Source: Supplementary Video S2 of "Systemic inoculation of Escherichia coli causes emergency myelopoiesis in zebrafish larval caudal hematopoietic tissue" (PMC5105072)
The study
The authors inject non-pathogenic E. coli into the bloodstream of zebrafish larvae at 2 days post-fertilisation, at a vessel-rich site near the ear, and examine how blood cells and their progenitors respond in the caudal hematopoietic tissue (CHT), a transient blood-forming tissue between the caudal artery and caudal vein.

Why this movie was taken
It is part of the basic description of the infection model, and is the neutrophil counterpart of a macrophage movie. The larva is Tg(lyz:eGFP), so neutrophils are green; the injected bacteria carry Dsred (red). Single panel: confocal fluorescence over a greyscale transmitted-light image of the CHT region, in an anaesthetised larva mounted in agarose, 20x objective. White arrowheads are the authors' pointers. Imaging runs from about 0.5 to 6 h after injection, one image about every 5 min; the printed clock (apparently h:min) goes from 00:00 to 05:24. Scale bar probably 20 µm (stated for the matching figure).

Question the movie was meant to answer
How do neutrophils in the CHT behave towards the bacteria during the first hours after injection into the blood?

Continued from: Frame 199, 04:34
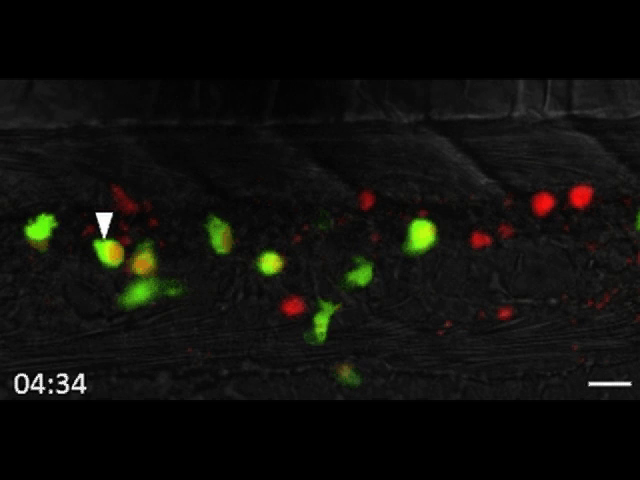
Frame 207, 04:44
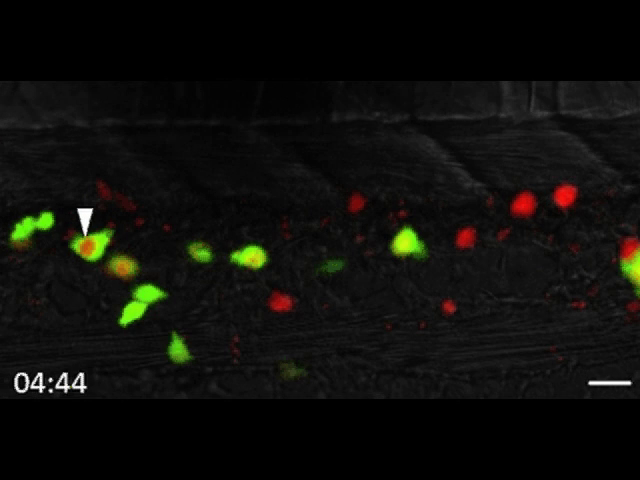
Loaded neutrophils hold their bacteria while Dsred-poor ones keep crawling. The arrowed neutrophil broadens and puts out a small protrusion, yet its Dsred core becomes more fully surrounded by eGFP by 04:44, which fits internal cargo; its rounded double-positive partner stays loaded too. The mid-tissue neutrophil also keeps its mixed core while extending a short process, further supporting uptake there.

Below them, the blurred neutrophil gives way by 04:39 to three without obvious Dsred, while two neutrophils farther along leave their places. Some probably crawled in, although identities are uncertain; by 04:44 two touch and one lies at the vein, so loaded cells are not holding them there.

The loaded neutrophil between the arrowed and mid-tissue cells shrinks and dims. Its Dsred patch weakens too but stays above that of Dsred-poor neighbours, so it is probably leaving focus rather than losing its load. Beyond the arrowed cell, the overlying eGFP hooks out and becomes two-lobed while a dim mixed body stays beneath, so the loaded neutrophil there is more likely hidden by Dsred-poor ones than emptied. The double-positive group at the far end comes into view partly because the larva shifted.

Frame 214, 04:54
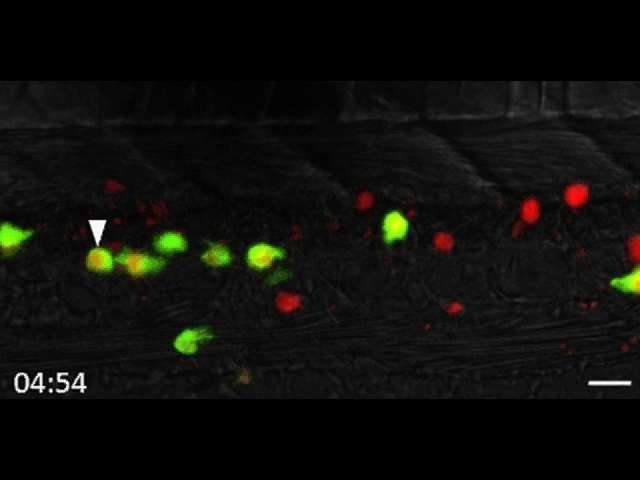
Dsred-poor neutrophils gather around loaded ones, which keep their bacteria. The touching pair separates by 04:49, and by 04:54 neither cell remains in its old place; eGFP profiles now crowd into the row of loaded cells, so at least one has probably crawled there. Local attraction is possible, but earlier contacts of this kind were brief.

After discounting a larval shift of about 5 µm, the arrowed neutrophil retracts its protrusion, rounds up and moves roughly 6 µm with its Dsred core, again fitting internal cargo. Its double-positive partner gains eGFP on both sides by 04:54, either by stretching or because a newcomer overlaps it. The mid-tissue neutrophil also keeps its mixed core. The dimmed neutrophil between them shows its Dsred patch clearly again, so its fading was probably a focus effect.

Nearer the artery, a neutrophil branches, then compacts about 10 µm away; it is probably the mixed neutrophil that came from the far end, although its bright eGFP hides any load. A nearby Dsred-only body shifts roughly 14 µm after 04:49, fitting a mobile cell that carries bacteria. The vein neutrophil ruffles and stretches in place.

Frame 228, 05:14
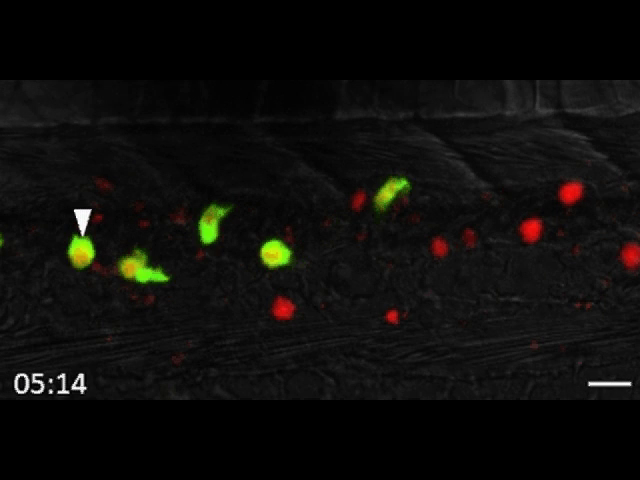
The crowd around the loaded neutrophils disperses, while most loaded cells stay near their places and keep their bacteria. By 05:04 the arrowed neutrophil's partner is compact and mixed again as Dsred-poor neutrophils appear below the row, so the eGFP flanking it was probably newcomers. One touches it again by 05:14, still without obvious Dsred. The vein neutrophil crawls inward by 04:59, thins and branches, then fades from view.

The arrowed neutrophil keeps its load, although the Dsred now sits toward one side under an eGFP cap, a less complete enclosure than at 04:44. The mid-tissue neutrophil rounds up around its mixed core. The neutrophil between them crawls roughly 15 µm toward the artery with a variable Dsred patch, which modestly supports uptake if it is the same cell.

Nearer the artery, the mobile neutrophil from the far end dims, stretches and shows its mixed signal plainly from 04:59 onward. Raised Dsred was already detectable in it, so this is more likely an old load unmasked as its strong eGFP fades than newly collected bacteria. It keeps crawling. A small Dsred-only body moves about 25 µm, mostly after 05:04, probably within a mobile cell.

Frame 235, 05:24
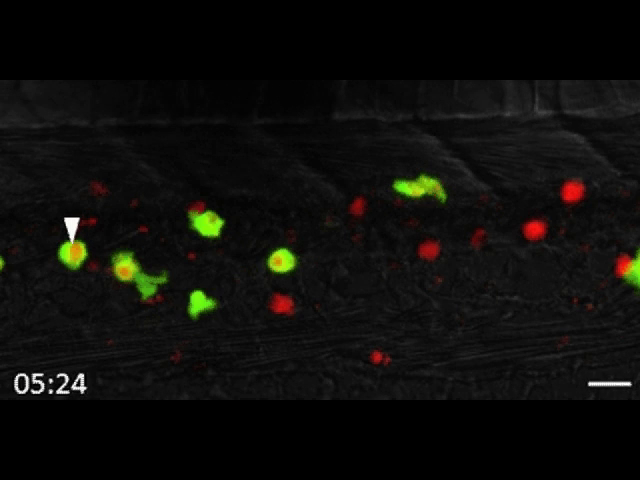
The loaded neutrophils end the movie still holding their bacteria, while Dsred-poor ones keep crawling. In the arrowed neutrophil the Dsred core shifts from one end to one side as the cell puts out a short protrusion by 05:19 and then rounds up. Cargo moving with cell shape fits internal bacteria, although one plane cannot prove it. Its partner and the mid-tissue neutrophil both show a Dsred core in an eGFP rim.

The partner's Dsred-poor visitor is gone by 05:19, leaving a dim eGFP profile. A bright neutrophil nearby, probably the visitor, then crawls about 20 µm toward the vein by 05:24, while a dim branched one touches the partner.

Toward the artery, one neutrophil rounds up with its small Dsred spot and now meets a Dsred body; the mobile mixed one crawls a further 15 µm or so, so carrying bacteria does not stop a neutrophil from migrating. At the far end, an arriving neutrophil abuts a large Dsred body. Most other Dsred-only bodies persist unvisited, so over these hours neutrophils probably take up only part of the bacteria. Macrophages may hold much of the rest, but nothing in this larva labels them.

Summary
The caudal hematopoietic tissue holds neutrophils and other phagocytes close to blood flow, so blood-borne bacteria meet them here. At 00:00, Dsred streaks show bacterial transport along both vessels, and some neutrophils already overlap Dsred. Streaks fall sharply by 00:49 and are scarce from about 01:25, with isolated ones at 02:39 and 03:49, while small Dsred specks first increase in the tissue. Bacteria have therefore probably left the blood early, although slower flow could contribute. Dsred-poor neutrophils crawl, gather briefly around deposits and leave, often without clearing them. The arrowed signal first contains several closely associated cells. By 01:34 one is a free, rounded neutrophil with a Dsred core inside an eGFP rim, and it probably keeps that load to the end. At 03:14 two neutrophils close on a Dsred body left by the original bacteria-rich cluster. One curves around Dsred at 03:54 and retains a mixed core from 04:04 to 05:24, probably after engulfing it. Many Dsred-only bodies remain, and some move slowly, so unlabelled cells hold much of the bacteria. Dsred shows location, not whether bacteria are alive.

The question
The movie answers partly. Neutrophils patrol the tissue, repeatedly contact bacteria or bacteria-loaded cells, and some probably engulf bacteria and carry them for hours. The best evidence is the arrowed neutrophil, with its rimmed Dsred core at 01:34, 02:09 and 05:24, and the mid-tissue neutrophil from 03:54 onward. Many contacts are brief: the strand covered at 01:09 is bare again at 01:19, and Dsred-only bodies remain at 05:24. Convergence at 03:14 suggests attraction but does not prove it. A single plane cannot fully prove internalisation, very bright eGFP can hide or mimic a load, and the movie shows neither bacterial killing nor where most uptake occurred. Without an uninfected control, it cannot show that infection changed neutrophil motility.

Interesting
First, loaded neutrophils differ in mobility. The arrowed and mid-tissue cells stay rounded and local, but a mixed neutrophil leaves the far end by 02:19 and ends roughly 65 µm away, and another mixed cell travels about 34 µm between 03:04 and 03:49. A load therefore does not stop migration; whether it slows it is open. Confidence is moderate for movement, low for any slowing. Tracking neutrophils in three dimensions before and after uptake, with bead-injected controls, would test this.

Second, neutrophils gather at two separate mid-tissue deposits: a dim one at 00:49 and 01:24, and the former cluster's body at 03:14. This could be short-lived swarming driven by bacterial products or neutrophil signals such as leukotriene B4, which organises swarms in other settings (PMC7372224). Confidence is low, because crowding by chance remains possible. Comparing arrivals with simulated random walks, then blocking leukotriene signalling, would help.

Third, neutrophils touch Dsred-only bodies yet usually leave them behind. These need not be macrophages: in the companion macrophage movie, about half the cell-sized Dsred bodies near 01:40 had no macrophage reporter on or beside them, whereas almost all did after about 03:50. They could be endothelium, dying cells or unlabelled phagocytes that other phagocytes take up later, as the mid-tissue neutrophil may have done. Macrophage reporters can also weaken in infected cells (PMC4596833). Confidence is moderate for contact without clearance, low for cell identity. Two-colour macrophage and endothelial reporters with a death marker and fast volumetric imaging would identify the holders; macrophage depletion would test whether neutrophils then collect more.

